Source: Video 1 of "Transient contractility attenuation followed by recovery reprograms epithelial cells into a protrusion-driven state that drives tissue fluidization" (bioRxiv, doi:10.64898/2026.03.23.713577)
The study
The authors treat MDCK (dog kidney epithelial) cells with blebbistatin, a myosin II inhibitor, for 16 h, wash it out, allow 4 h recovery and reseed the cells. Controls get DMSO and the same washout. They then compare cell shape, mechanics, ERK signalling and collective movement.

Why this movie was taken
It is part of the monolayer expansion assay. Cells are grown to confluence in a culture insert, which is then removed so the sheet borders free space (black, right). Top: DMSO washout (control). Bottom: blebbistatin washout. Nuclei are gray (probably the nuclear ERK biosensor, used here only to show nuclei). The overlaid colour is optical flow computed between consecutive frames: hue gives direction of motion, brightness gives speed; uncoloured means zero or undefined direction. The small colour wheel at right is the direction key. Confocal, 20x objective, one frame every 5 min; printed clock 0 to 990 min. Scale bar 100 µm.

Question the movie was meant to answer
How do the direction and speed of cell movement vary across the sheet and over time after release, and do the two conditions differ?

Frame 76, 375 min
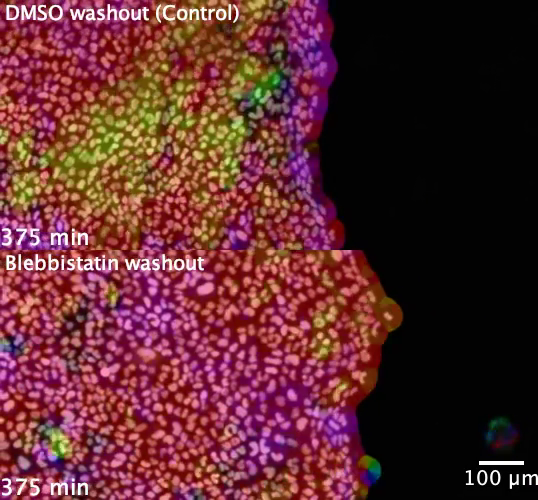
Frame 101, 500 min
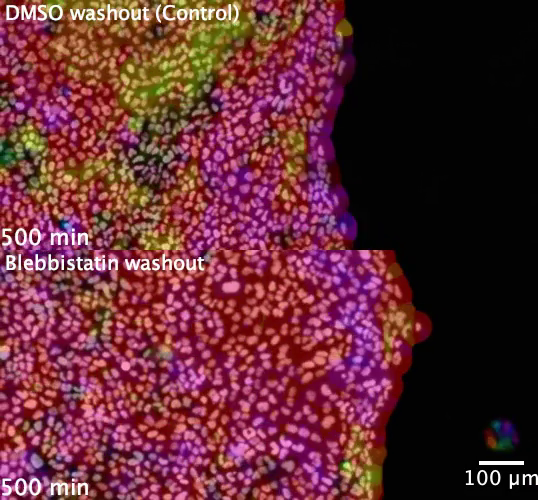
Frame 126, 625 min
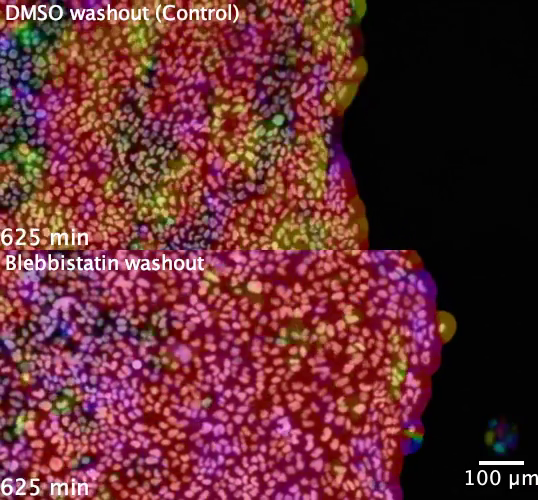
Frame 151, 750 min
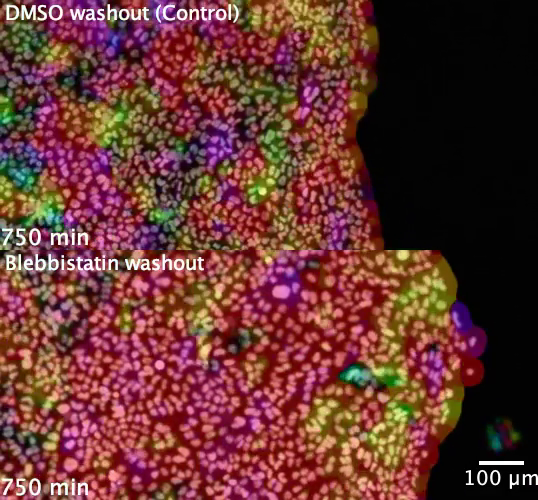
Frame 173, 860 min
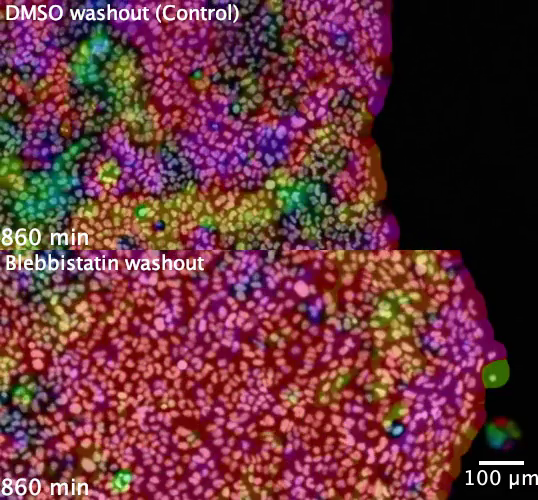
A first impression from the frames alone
Control cells advance in repeated rearward velocity pulses, while the blebbistatin-washout sheet has one early pulse and then nearly steady flow. Seen: in control, bands of fast outward motion separated by slow or partly inward belts shift rearward at about 2-4 µm/min, about every 2 h. After about 250 min the blebbistatin-washout sheet flows outward with little pulsing. Established: backward velocity and ERK waves occur in MDCK layers. The unexplained part is that past contractility loss, many hours after washout, goes with a change from pulsed to steady motion. Inference: mechanochemical feedback (stretch to ERK to contraction) may be damped, or sustained outward polarity may keep cells out of the oscillating regime.

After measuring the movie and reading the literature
Control cell sheet pulses; blebbistatin-washout sheet flows steadily
In one filmed pair of spreading kidney cell sheets, the control sheet sped up and slowed down in backward-moving waves about every two hours deep inside it, while the sheet that had earlier been treated with a myosin blocker and washed showed one starting wave and then steady flow, which is what the authors themselves report and plot.

Limits first: there is one control and one blebbistatin-washout expansion field, replicates are not available, and no experiment here tests the cause.

When a confined MDCK sheet is released, waves of faster motion can run backwards from the edge. The first reader saw these in the control and, after one initial wave, not in the washout sheet.

I re-measured velocity from the nuclei; the result agrees with the authors' colour overlay (r=0.91 and 0.89). The control shows 3, 3 and 6 discrete pulses after 250 min at three fixed positions, the washout sheet 0, 0 and 1. Control pulses recur about every 2 h and move rearward at about 3 um/min, changing velocity by about a third deep in the sheet. The washout sheet has one early wave, then flow with 7-15% fluctuation and no rhythm. Weak pulses, a quarter of the control's size, would have been missed.

Two parts of the reader's account fail. The slow belts are rarely inward (1.6% of local samples). And the difference does not span the whole sheet: within 380 um of the moving edge the two sheets fluctuate equally in absolute terms, and a 2 h rhythm was seen in the control only deeper.

ERK activity in the same field pulses with velocity in the control (r=0.76) and is higher and flatter after washout. In one independent confluent field, washout motion is far more persistent, but neither condition shows a clean period.

Density was the chief rival. At shared local density, 27 of 30 control boxes pulse more than the median of 26 washout boxes. These boxes share one field per condition, so this argues against density here and not in general.

The mechanism is inferred. Loss of both rhythms with the first wave intact fits a weakened contractile half of the ERK feedback, or sustained protrusion overriding it; Fig 5 supports protrusion. ERK and velocity nevertheless stay coupled after washout (r=0.49; Fig S4), and contraction was not measured here.

None of the main claim is new. The source states it in nearly the same words, cites this video, plots it in Fig 3B,E,F and proposes the same mechanism. The nearest independent paper opened, Tlili 2018, has 2 h backward waves of 15-30% in MDCK, strongest near the front. Thiagarajan 2022, not opened, is credited with the pulsatile-to-flowing switch.

For the authors: control pulses grow with depth in this field, and its edge advances at 14.3 um/h, below the roughly 22.5 plotted in Fig 3C, while washout (28.9) is near the plotted 30. A different definition of edge speed or a slow example could explain this.

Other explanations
1) Density. Tested in local boxes (about 237 x 89 um, three time windows): in the shared range 1435-1751 nuclei/mm2, median relative pulse SD was 0.25 in 30 control boxes and 0.09 in 26 BWO boxes; 27 of 30 control boxes exceeded the BWO median, 17 of 30 exceeded the BWO maximum. Density and relative SD were nearly unrelated within each sheet (r=0.11, -0.11). Boxes come from one field per condition, so they are not independent. The paper's own matching (Fig 4E,F,J) covers speed, order and MSD exponent, not waves. Probability as main cause 0.10.
2) Sustained outward polarity or front pulling keeps cells out of the oscillating regime. The lack of a 2 h rhythm near the control front fits this. Not separable here; 0.20.
3) Chance difference between two fields: cannot be excluded with 1 per condition, and control pulsing was strongest in one 3.5 h episode; about 0.12.
4) Analysis artefact (averaging over a curved front, advection, jitter, overlay): small boxes 0.33 vs 0.15, material paths, ERK channel and overlay colour all agree; 0.03.

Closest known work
Nearest opened: the source preprint 10.64898/2026.03.23.713577 - same movie, observation and explanation; nothing of the main claim is left as new. 
Nearest opened independent paper: PMC5990758, Tlili 2018: MDCK backward velocity waves, period about 2 h, amplitude 15-30%, frequency dependent on front density, damped or lost with CK666. Differs: wave speed about 10 um/min (here about 3), waves best seen NEAR the front and fading with depth (here the reverse), no blebbistatin washout. 
Not opened: Thiagarajan 2022, iScience 25:105053 (31 did not return it), which by the source's introduction already reports blebbistatin treatment and washout and pulsatile-to-flowing switching; Hino 2020 and Boocock 2021 (cited), ERK waves; PMC8548211 (abstract only), EGFR ligands and ERK waves.
Left as new: at most the depth dependence, in 1 field.

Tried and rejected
Rejected: net inward belts; pulsing across the full depth; density as sufficient cause in this field; artefacts of averaging, advection, detrending or overlay. Corrected from my first draft: 'within 300 um of the edge' had been read in lab coordinates; the moving-edge profile replaces it, and the failed colour check is replaced by a successful one. Not read as waves: BWO lag peaks at 135-150 min for 160-240 um (r 0.45-0.66), which do not continue from the short-distance lags (5-20 min); they may reflect slow drift in speed, but a very slow weak wave is not ruled out. No clean period in Video 4 in either condition.

